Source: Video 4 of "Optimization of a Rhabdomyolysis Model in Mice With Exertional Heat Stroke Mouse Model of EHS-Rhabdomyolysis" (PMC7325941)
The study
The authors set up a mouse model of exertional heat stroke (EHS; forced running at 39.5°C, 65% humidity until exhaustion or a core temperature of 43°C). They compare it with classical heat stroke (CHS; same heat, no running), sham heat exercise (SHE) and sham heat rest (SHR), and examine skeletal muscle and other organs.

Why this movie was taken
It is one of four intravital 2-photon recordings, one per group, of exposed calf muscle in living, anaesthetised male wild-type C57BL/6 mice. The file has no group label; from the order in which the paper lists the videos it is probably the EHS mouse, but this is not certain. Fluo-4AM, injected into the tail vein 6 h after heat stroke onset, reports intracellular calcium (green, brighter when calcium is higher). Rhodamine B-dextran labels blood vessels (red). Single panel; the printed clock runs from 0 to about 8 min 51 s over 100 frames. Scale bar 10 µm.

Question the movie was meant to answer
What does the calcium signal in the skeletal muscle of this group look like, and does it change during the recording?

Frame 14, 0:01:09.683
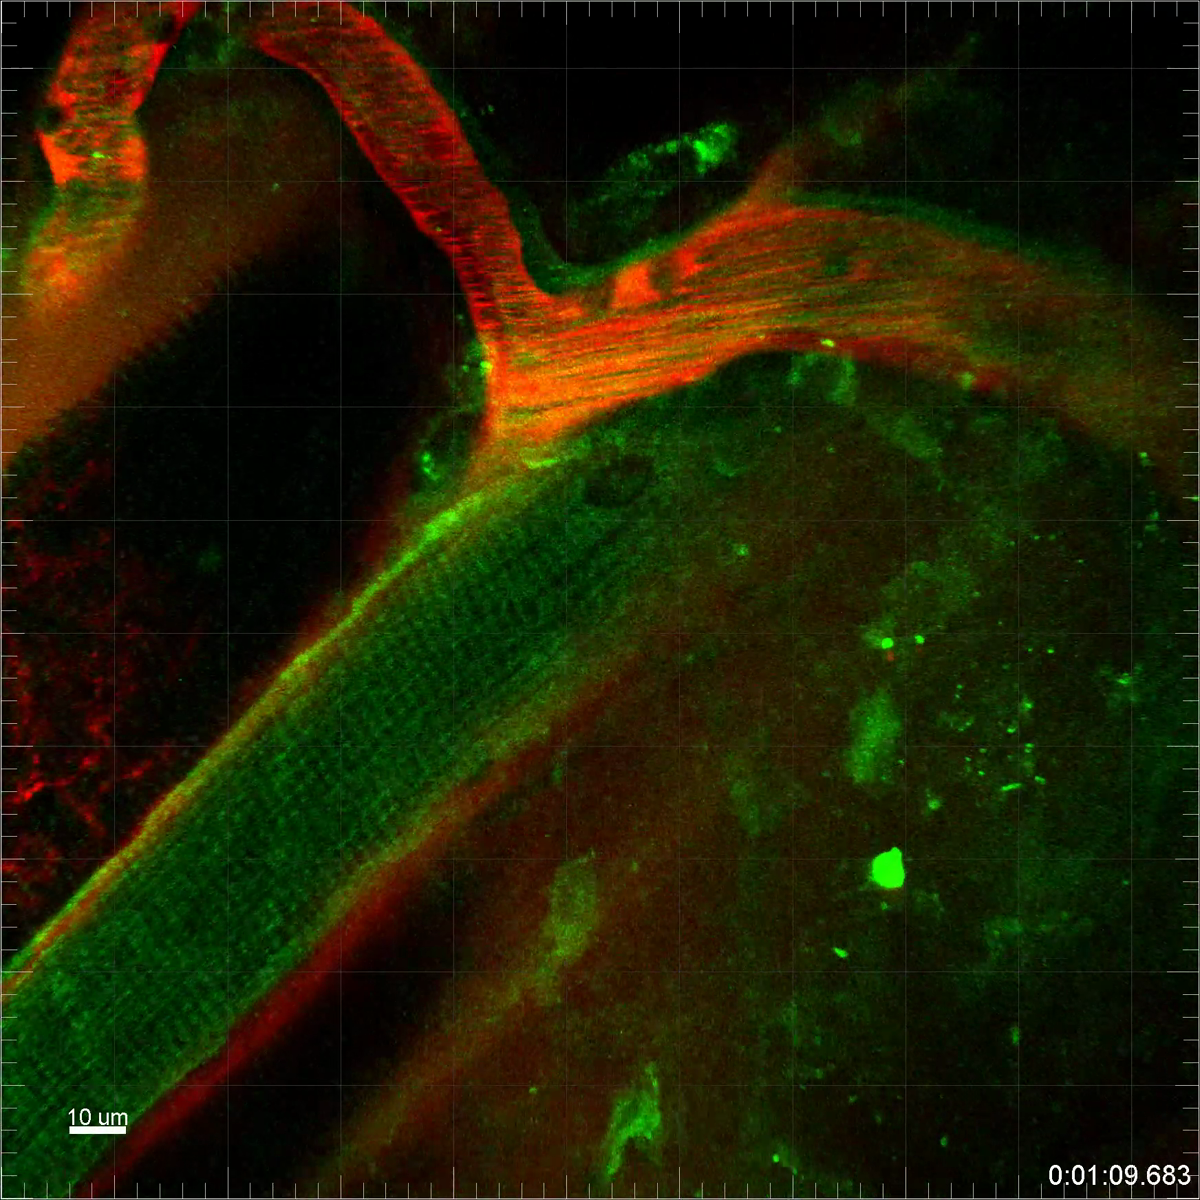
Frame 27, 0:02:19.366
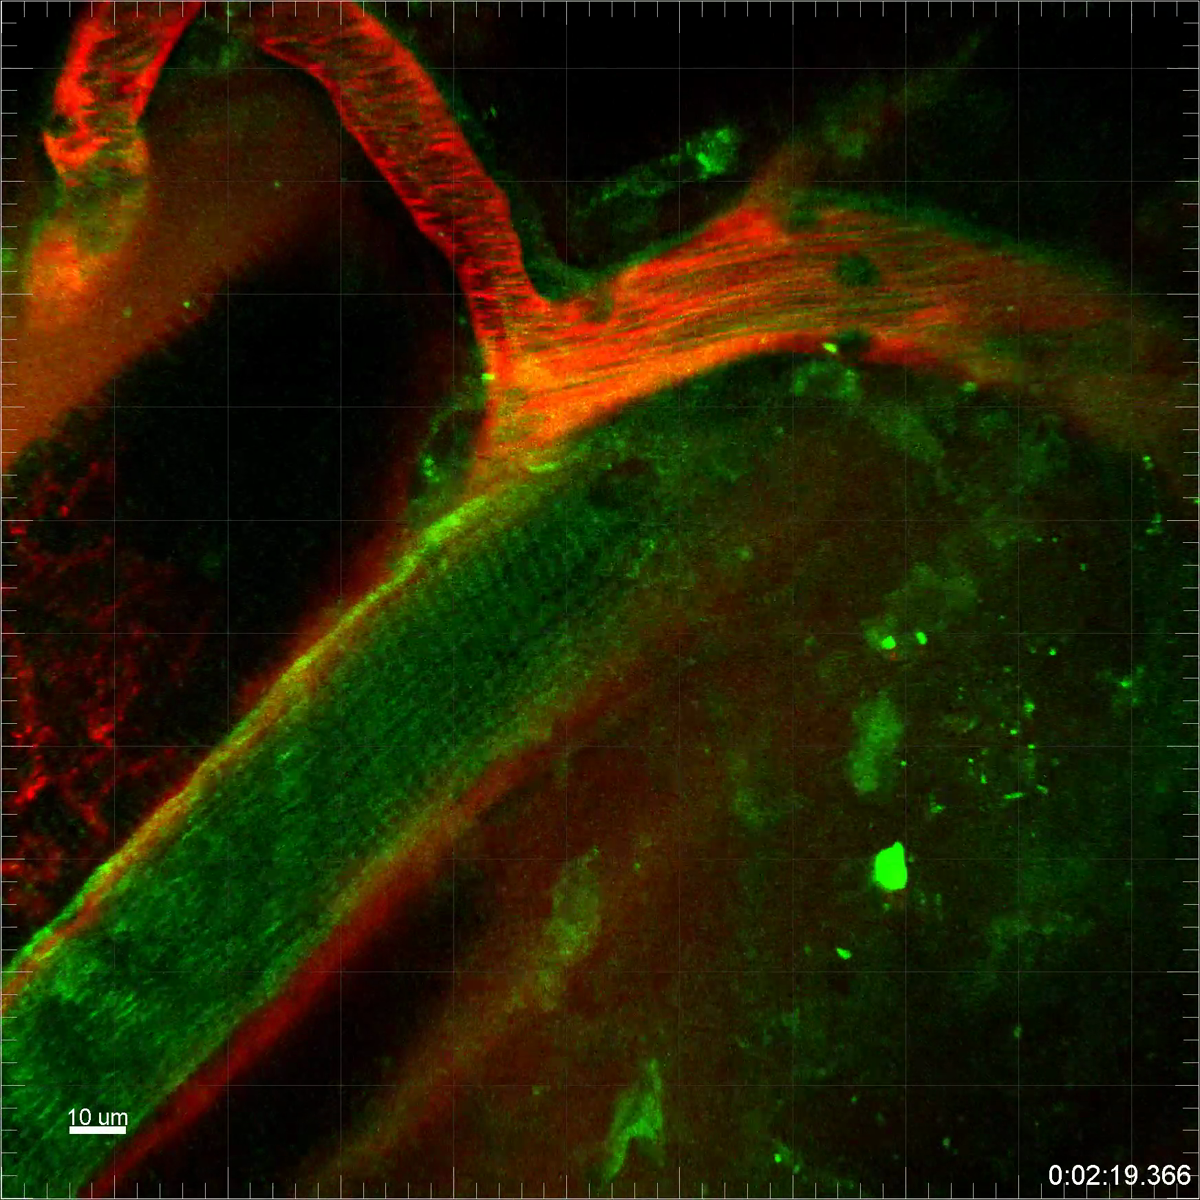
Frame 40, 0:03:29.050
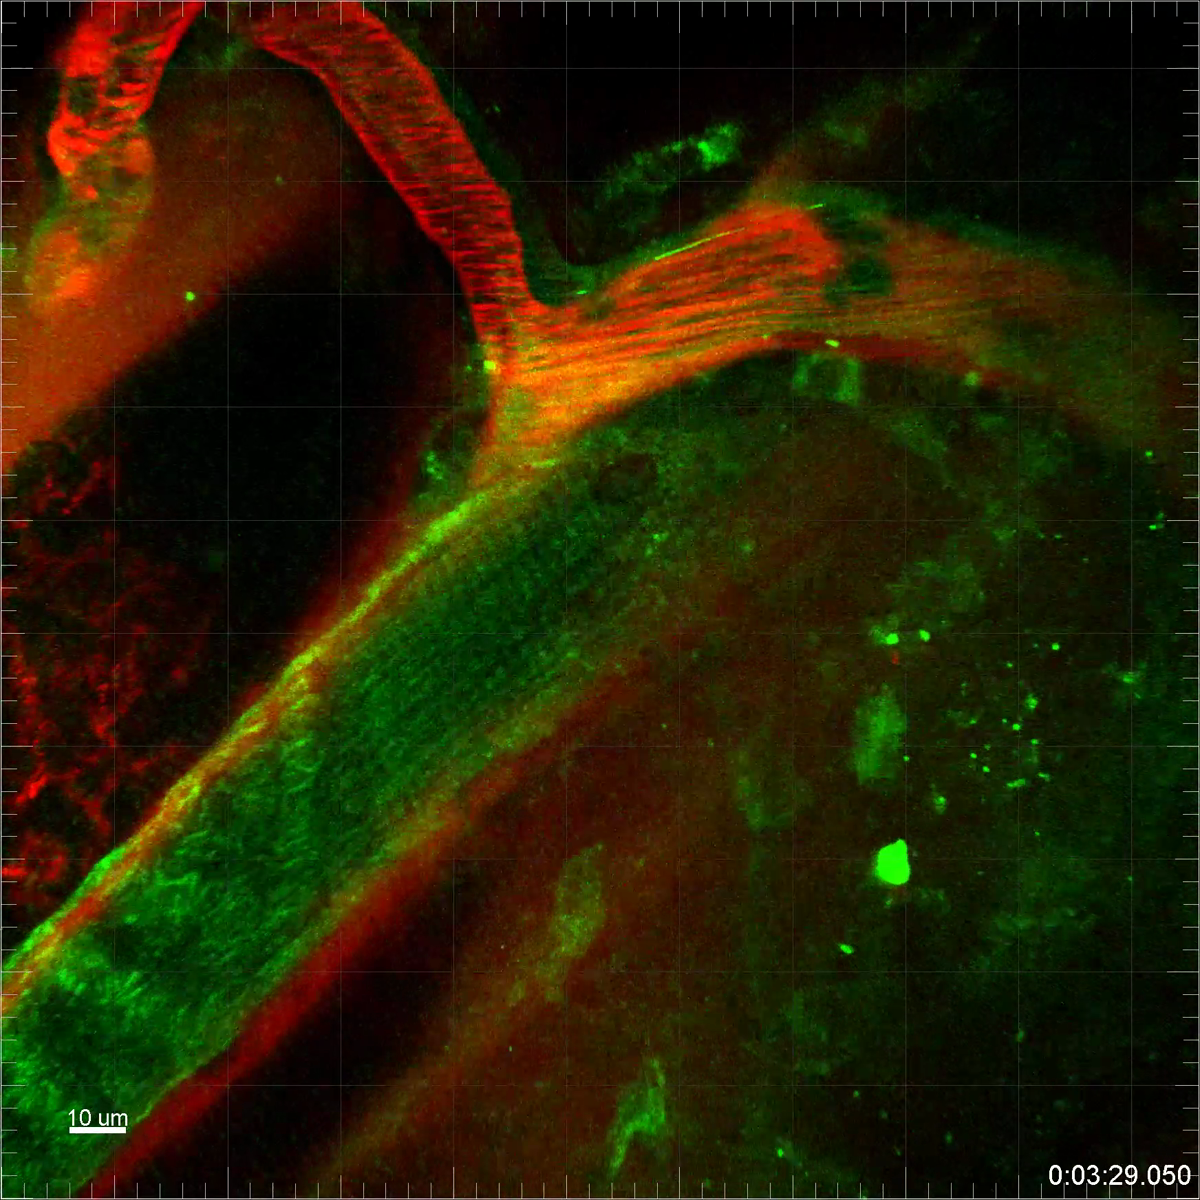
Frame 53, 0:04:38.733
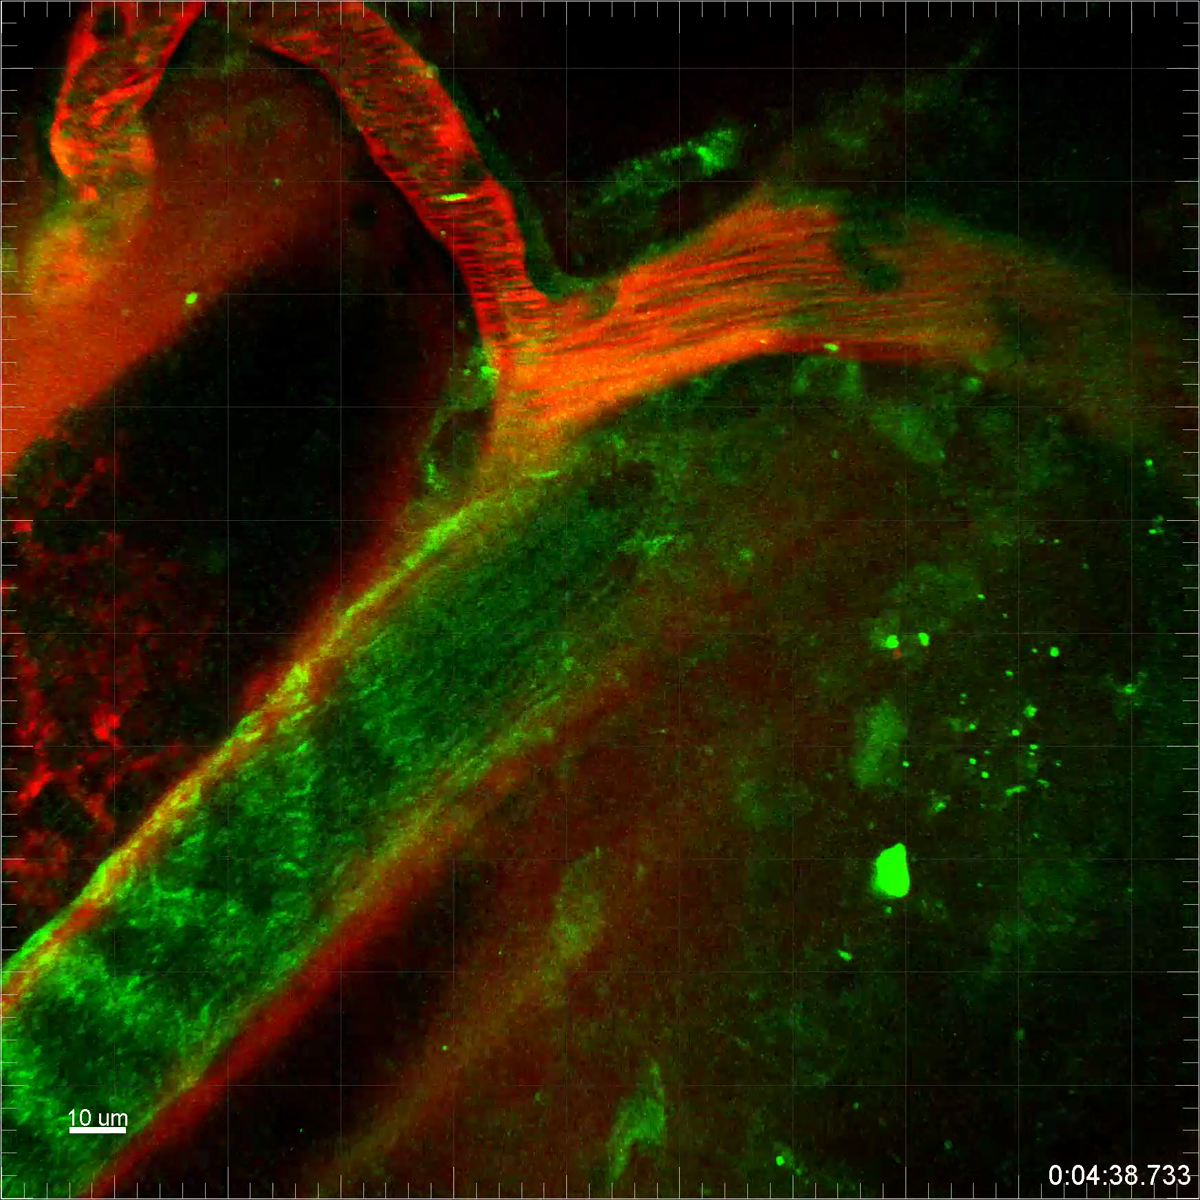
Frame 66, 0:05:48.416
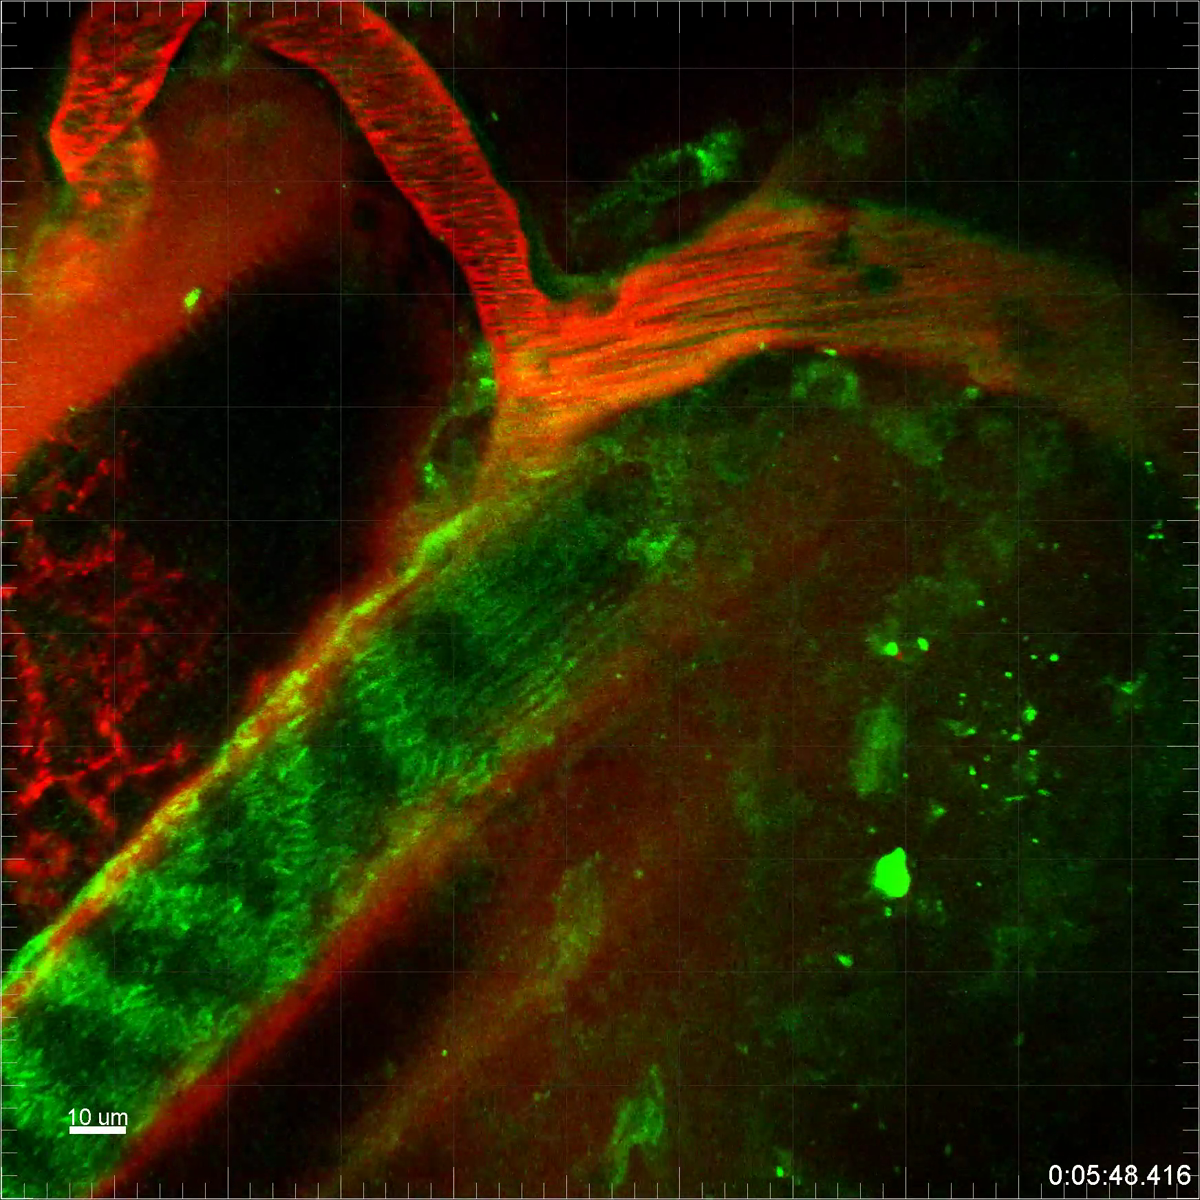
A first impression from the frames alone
The leak boundary is toothed at about sarcomere spacing. The strip's edge is sharp and comb-like in the close-ups, with fine regular teeth that I judge by eye to be roughly 2.5-3 µm apart. This is close to the 2.9 µm striations of the imaged fibre. The teeth stay in place while dextran rises. Loose interstitial fluid against a smooth surface would not give such an edge. Three readings fit: (a) the dark area is an unloaded fibre with a scalloped (festooned) sarcolemma outlined by leaked dextran; (b) dextran enters T-tubule mouths; (c) the strip is itself a fibre with a leaky membrane, filling up to its sarcomeric edge. Reading (c) would turn 'vascular leak' into fibre necrosis, the outcome the model is meant to produce.

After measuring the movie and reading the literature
Muscle striations, not dextran, tooth the border
The comb along the edge of the leaked red dye is real and has muscle-sarcomere spacing, but it is almost entirely in the green channel and most likely shows the ordinary striations of the neighbouring muscle fibre rather than dextran filling a toothed edge.

What could not be tested comes first: nothing here shows directly which side of the border owns the comb, or what makes it green. This is one border in one movie.

Beside a narrow vessel, a broad strip fills with red dextran, and its border with a dark area looks toothed. The first reader took the teeth to be the leak boundary itself and proposed a festooned membrane, T-tubule mouths or a leaky fibre.

The comb is real. In green, just outside the border, its period is 15.6-16.3 px in 7 of 7 time windows, about 2.8-2.9 um, close to the calcium-bright fibre measured alike (15.1-15.9 px). It is not a pixel or compression pattern, because it moves along the edge together with tissue specks, over about 12 px.

The dextran edge is not comparably toothed. Its swing at this period is 0.19-0.34 px against 2.97-4.84 px in green, 13-18 times smaller in 7 of 7 windows, and artificial 1 px red teeth were recovered. Against a purely green comb, red keeps a small swing above its spectral background in 7 of 7 windows. Channel mixing from green accounts for most of it, but real red exceeded the mixing-only version by 0.08-0.20 px in 6 of 6 comparisons. A dextran-outlined relief of a few hundredths of a micrometre therefore remains possible.

The simplest reading, about 65%, is that the dark area is a poorly loaded muscle fibre and the spines are striations in its rim. The late spines lie mainly on the dark side, and no sarcomeric peak is found inside the strip. The border's movement across the edge follows a dark-side spot (13 against 12 px) more than strip specks (6-7 px), so the apparent advance of red is mostly tissue movement. Against this, the early spines straddle the border, and striations in the dark interior are too weak to trace the comb inward. The tilt of the spines may be shear of sarcomere register; that is inference.

Green striations of 2.73-2.76 um occur in the other movies, clearly in 2 of 3 and in only two tiles of the third, so they are ordinary muscle structure. The border itself cannot be tested there.

None of the three proposed readings is supported by the teeth. A leaky fibre is not excluded: strip red rises from 87 to 208 at nearly constant green and the paper shows Evans blue uptake in this group. Interstitial fluid fits equally well.

The source paper shows a flipped still of this movie and does not discuss the border. The nearest known work images sarcomeres in living mouse muscle. Interest is low.

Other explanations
(a) Festooned fibre membrane outlined by leaked dextran: about 13%. For: the residual red swing of 0.08-0.20 px above mixing, and the border following dark-side tissue. Against: red swing at most 0.34 px (0.06 um); 1 px teeth would be seen. Only a very shallow festoon fits, and it would not account for the green comb. 
(b) Dextran in T-tubule mouths: about 6%. For: small, mostly in-phase red ripple. Against: green spines exist from the first window when red is low, and no independent red comb is resolved. 
(c) The strip is a leaky or necrotic fibre: about 12%. For: the strip fills with red, and the source paper shows Evans blue uptake in this group (Figure 4C). Against: no sarcomeric peak inside the strip at -40 or -60 px in either channel. A fibre that has lost its striations would look the same, so this is undecided, but the teeth do not support it. 
(d) Pixel, gridline or compression artefact: about 3%. Gridlines were masked; the comb moves with tissue specks over 11.9 px and tilts.

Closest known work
Nearest: PMC4879144 (opened), sarcomere pattern and length in living mouse muscle by second-harmonic imaging; same periodic structure, different contrast, no dextran border. PMC8416993 (opened): costameres align the membrane with underlying myofibrils, so periodicity at a fibre's edge is expected; isolated fibres, no leak. PMC4178183 (opened): mitochondria in pairs at T-tubules and under the membrane, a possible green source. PMC5976979 (opened): two-photon dextran leakage from muscle venules; no sarcomeric edge described in the passages read. Left as new: only this single view of a striated rim beside a dextran-filled space, which adds no new biology.

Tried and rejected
Global registration on red, and box registration at the edge, were not trusted (changing red intensity; gridline masks). Spectra near the bright adherent cell were swamped. Whole-frame SNR maps peak on fibre and vessel edges (51 deg), so other-movie periods were re-measured with an orientation limit. Ownership by along-edge motion: inconclusive, strip specks and dark-side spot move alike. Claim that the red edge shows no periodicity at all: withdrawn, since a small residue above mixing remains in 6 of 6 comparisons.

